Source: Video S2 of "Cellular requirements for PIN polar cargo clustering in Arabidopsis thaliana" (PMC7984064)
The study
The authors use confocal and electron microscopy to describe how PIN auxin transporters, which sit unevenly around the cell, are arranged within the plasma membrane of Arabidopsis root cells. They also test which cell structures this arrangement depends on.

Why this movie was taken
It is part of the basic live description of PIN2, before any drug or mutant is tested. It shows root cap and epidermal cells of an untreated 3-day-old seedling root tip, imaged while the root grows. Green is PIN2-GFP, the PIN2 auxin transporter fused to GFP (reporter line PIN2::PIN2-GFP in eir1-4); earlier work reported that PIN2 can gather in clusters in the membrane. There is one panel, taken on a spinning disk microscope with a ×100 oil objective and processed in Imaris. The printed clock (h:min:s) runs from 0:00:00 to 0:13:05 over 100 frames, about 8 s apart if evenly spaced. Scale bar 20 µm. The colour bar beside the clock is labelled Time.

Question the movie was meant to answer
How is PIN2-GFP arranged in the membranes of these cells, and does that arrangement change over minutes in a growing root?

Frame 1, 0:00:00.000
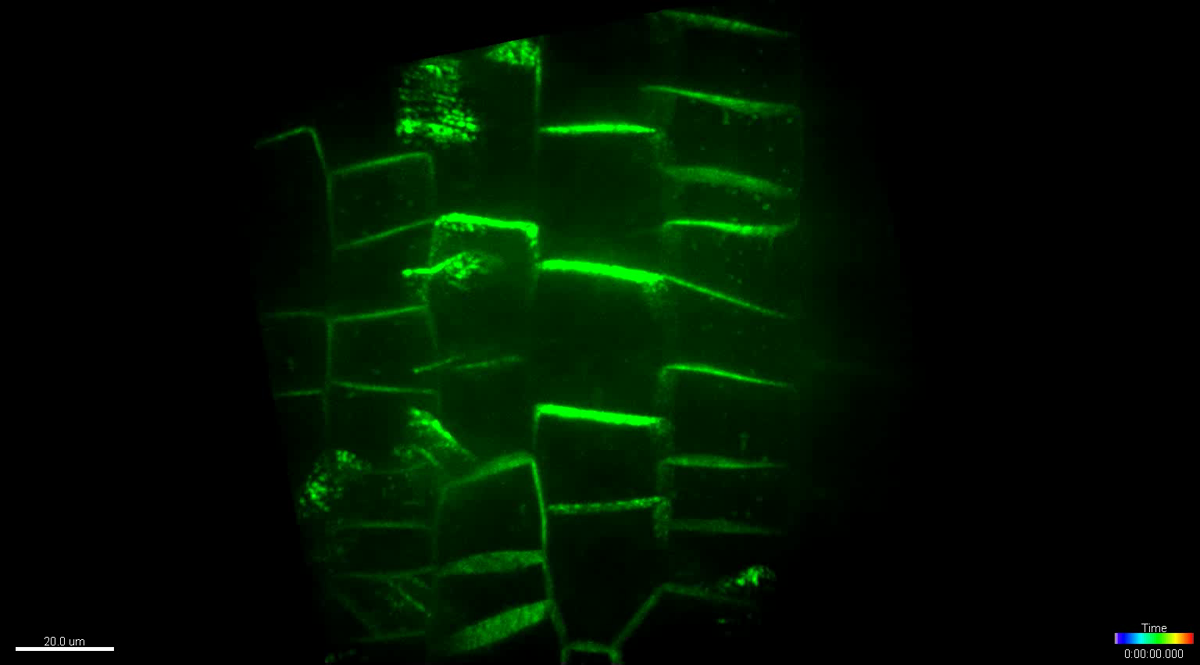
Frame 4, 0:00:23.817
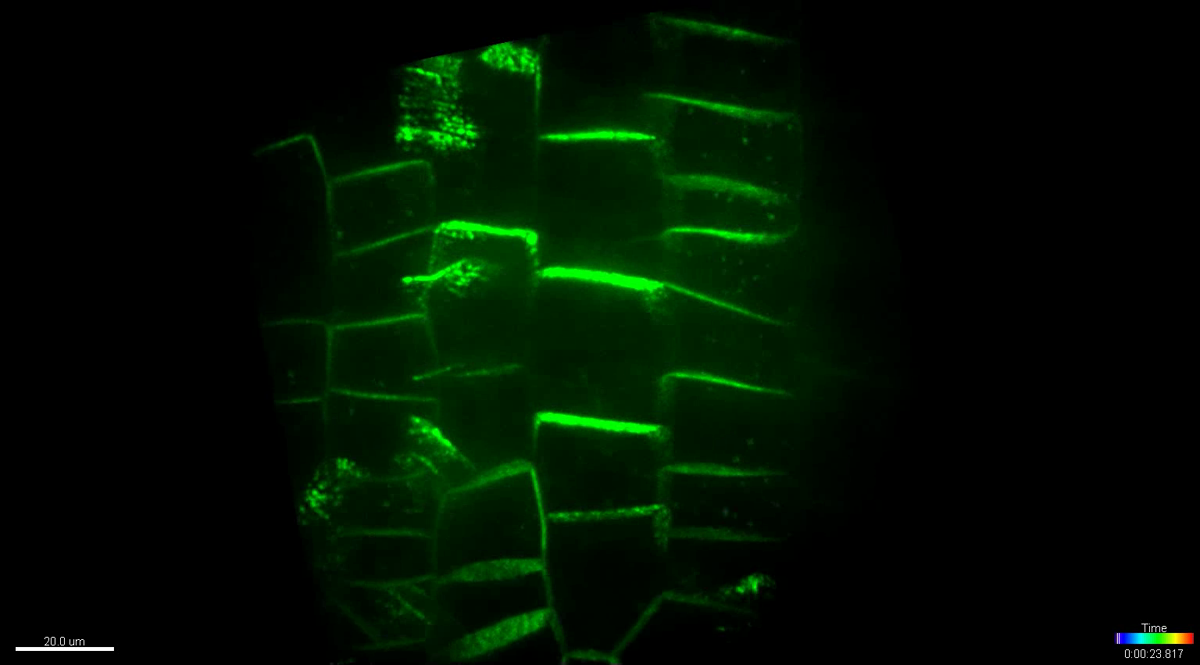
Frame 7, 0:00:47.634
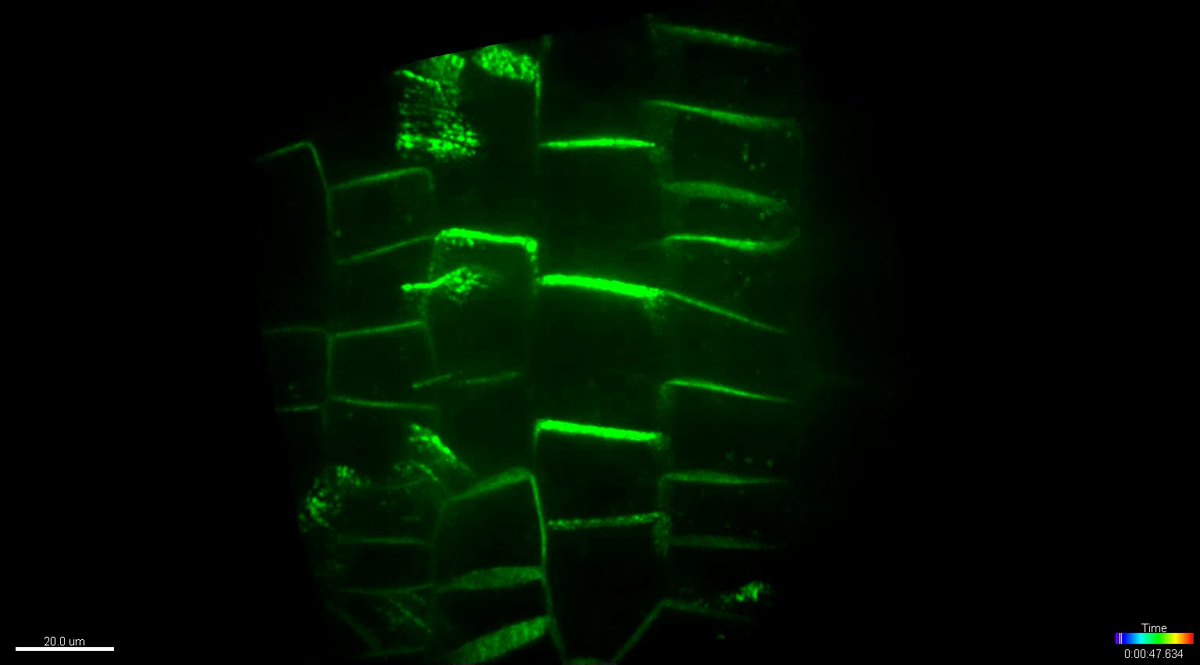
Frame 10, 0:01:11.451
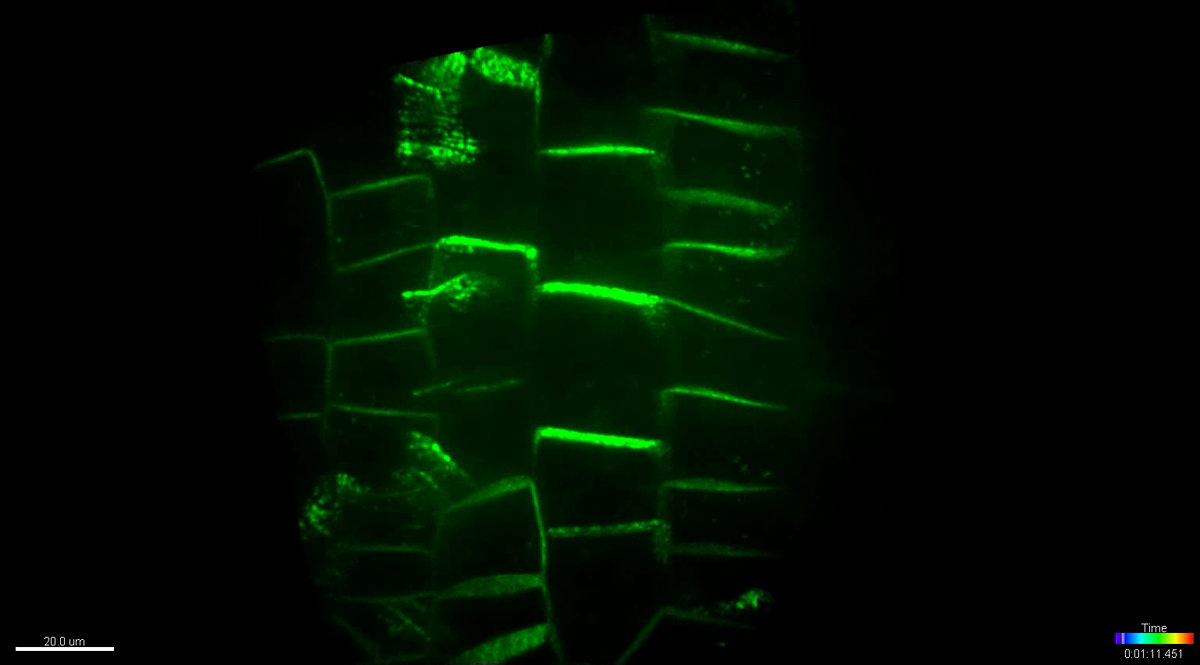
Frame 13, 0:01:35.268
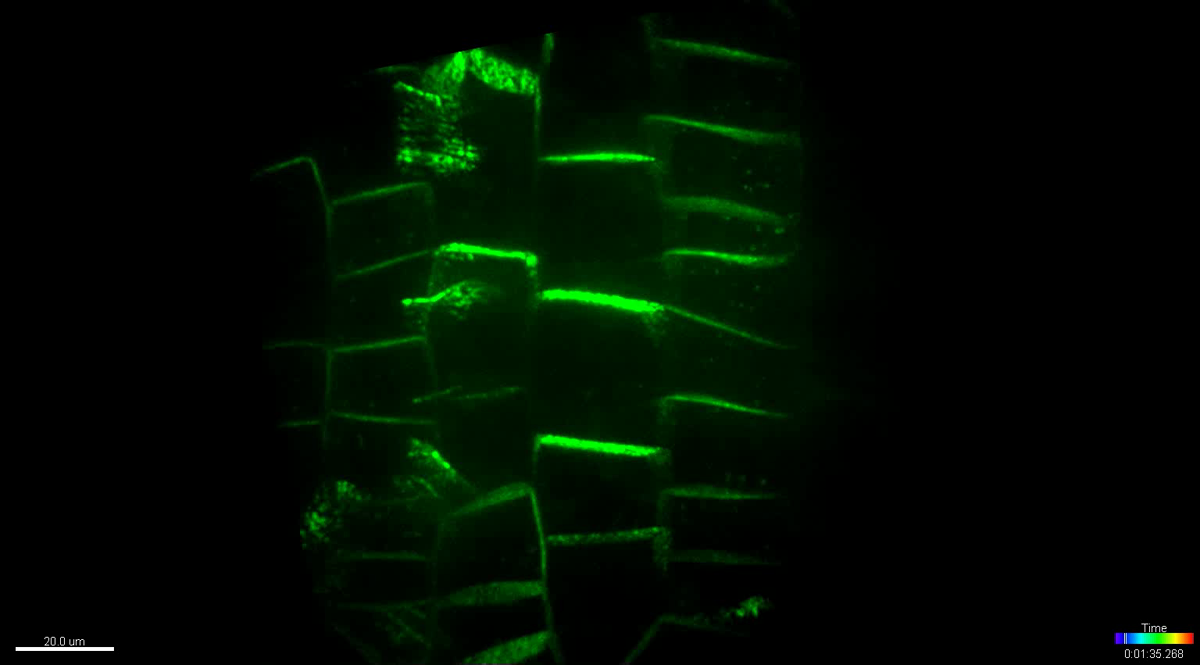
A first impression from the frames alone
PIN2 clusters form transverse rows that travel with the cell. Seen: clusters lie in several roughly parallel rows across the file, and the group keeps its alignment while the cell is carried tipward, until the finer rows fade. Established: cortical microtubules and cellulose in growing root cells often run transversely. Inference: rows may mean that PIN2 is placed or confined by wall fibrils or the cortical cytoskeleton. A folded membrane or one membrane with this curvature could also give rows, and only this cell shows them clearly.

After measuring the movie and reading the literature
Some PIN2 side-face clusters form short transverse streaks
On 3 of 5 side-face patches measured in one growing root, spots of the auxin transporter PIN2 form short streaks across the cell, and on the face that was followed they travel with the cell, but no such streaks appear on 4 faces of the paper's other movie viewed face-on, and the cause is untested.

What cannot be tested comes first. This movie has no microtubule, cellulose or uniform membrane marker, no raw stack and no stated z-step, so the proposed cause, confinement by wall fibrils or the cytoskeleton, is untested. Full rows crossing the face are not established either: its two sides do not register beyond chance (p 0.07-0.12) and gaps vary from 1.2 to 3.7 micrometres.

What is seen is smaller. PIN2 clusters on the reported face form short transverse streaks, more aligned than random spots in motion-corrected averages (0.33-0.39 against a limit of 0.17-0.18) and in single frames (0.27-0.34). They travel with the cell, about 130 pixels by frame 58, as neighbouring walls do, and the fine pattern is still recognisable (correlation 0.67). Fading is shared with other membranes.

The first reader thought only this cell showed rows. Of five side-face patches measured in frame 1, three have transverse streaks above chance, one of them borderline after correction and one close to a bright wall; two do not. In Video S1, viewed nearly face-on, none of four faces does, although one looser box had. This is one root per movie.

Optics is the strong rival. In Video S1, turning one fixed stack makes the central lateral wall develop transverse streaks, coherence 0.20 to 0.55, and the authors say clusters look longer in depth for optical reasons. But the edges of the imaged volume, calibrated on that rotation, show Video S2 close to untilted, with a small tilt not excluded. That lowers the tilt explanation without removing terraces from coarse z-steps on a sloping wall. I earlier counted perpendicular streaks on the netted wall against optics; that angle changes with the box and I withdraw it.

I give a real short-range arrangement about 38%, viewing geometry 37%, chance or edges 15% and folds 10%.

The paper reports that clusters are stable for 13 minutes and that disrupting microtubules or cellulose reduces clustering. Its Figs 1, 2, 4, 5, S1, S2, S3 and S5 show no measurement of cluster orientation. The nearest other opened papers concern PIN cluster size, mobility or polarity. What would be left as new is orientation within a face. Deciding it needs raw stacks with known z-step, side faces viewed along their normal in several roots, and a uniform membrane marker beside PIN2.

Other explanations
1. Viewing geometry: axial blur, a small camera tilt, or terraces from coarse z-steps on a sloping face, about 37% together. For: in Video S1 tilt alone turns one lateral wall from no significant streaks (coherence 0.20, 66 deg, p 0.22 at frame 1) to 0.28 / 0.38 / 0.55 at 28 / 16 / 8 deg (frames 8 / 16 / 30). The authors call z-elongation a purely optical artefact; z-step for the videos is not given. Against: Video S2 is near untilted (ratio 0.89-1.06, a small tilt of up to roughly 15-20 deg not excluded); row angle drifts; terraces should shift if the root moved in depth, yet the pattern held place over about 130 px. One former argument against, netted-wall streaks perpendicular to the rows, does not hold: 96-107 deg in a check but 177 deg in a check, depending on box and normalisation.

2. Chance or neighbouring bright edges, about 15%. For: 20-26 spots, face picked after looking, third patch borderline. Against: coherence above nearly all simulations on the reported face.

3. Folded membrane, about 10%: no membrane marker in this movie, cannot be tested.

4. Compression or camera lines: rejected, pattern moves with the cell.

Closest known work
Nearest: PMC7984064 (source, opened). Same movie; stable clusters, dependence on microtubules and cellulose. Left as new: only the orientation of clusters within a side face, on 3 of 5 patches.

PMC6601011 (opened): wall perturbation changes PIN3 and FLS2 cluster size and mobility in hypocotyl; the cytoskeleton affects FLS2 but not PIN3. No row alignment in passages read.
PMC2957402 (opened): PIN1 polarity parallels microtubule arrays in the shoot meristem; concerns which wall, not rows within a face.
PMC6628292 (opened): PIN2 polarity forms without an intact cytoskeleton; polarity only.
PMC7821329 (opened): PIN2 hyperclusters under salicylic acid; no transverse order in passages read.
PMC8112251 (opened): PIN polarity by limited lateral diffusion; no rows in passages read.
PMC3865442: listed only, not opened. PMC3261718: not available.

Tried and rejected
First phase-correlation tracker lagged and was replaced. First alignment test included the bright band edge; repeated without it. My earlier leading reading, that the rows are mainly camera tilt, was weakened when the edge calibration succeeded (first attempt crashed; single edge fit in a check had suggested about 20 deg). The first face survey averaged 3-4 unregistered frames, which smears vertically (reported face came out at 101 deg); discarded and redone on single frames. Netted-wall angle is not robust and is no longer used. Compression grid and duplicate frames rejected.

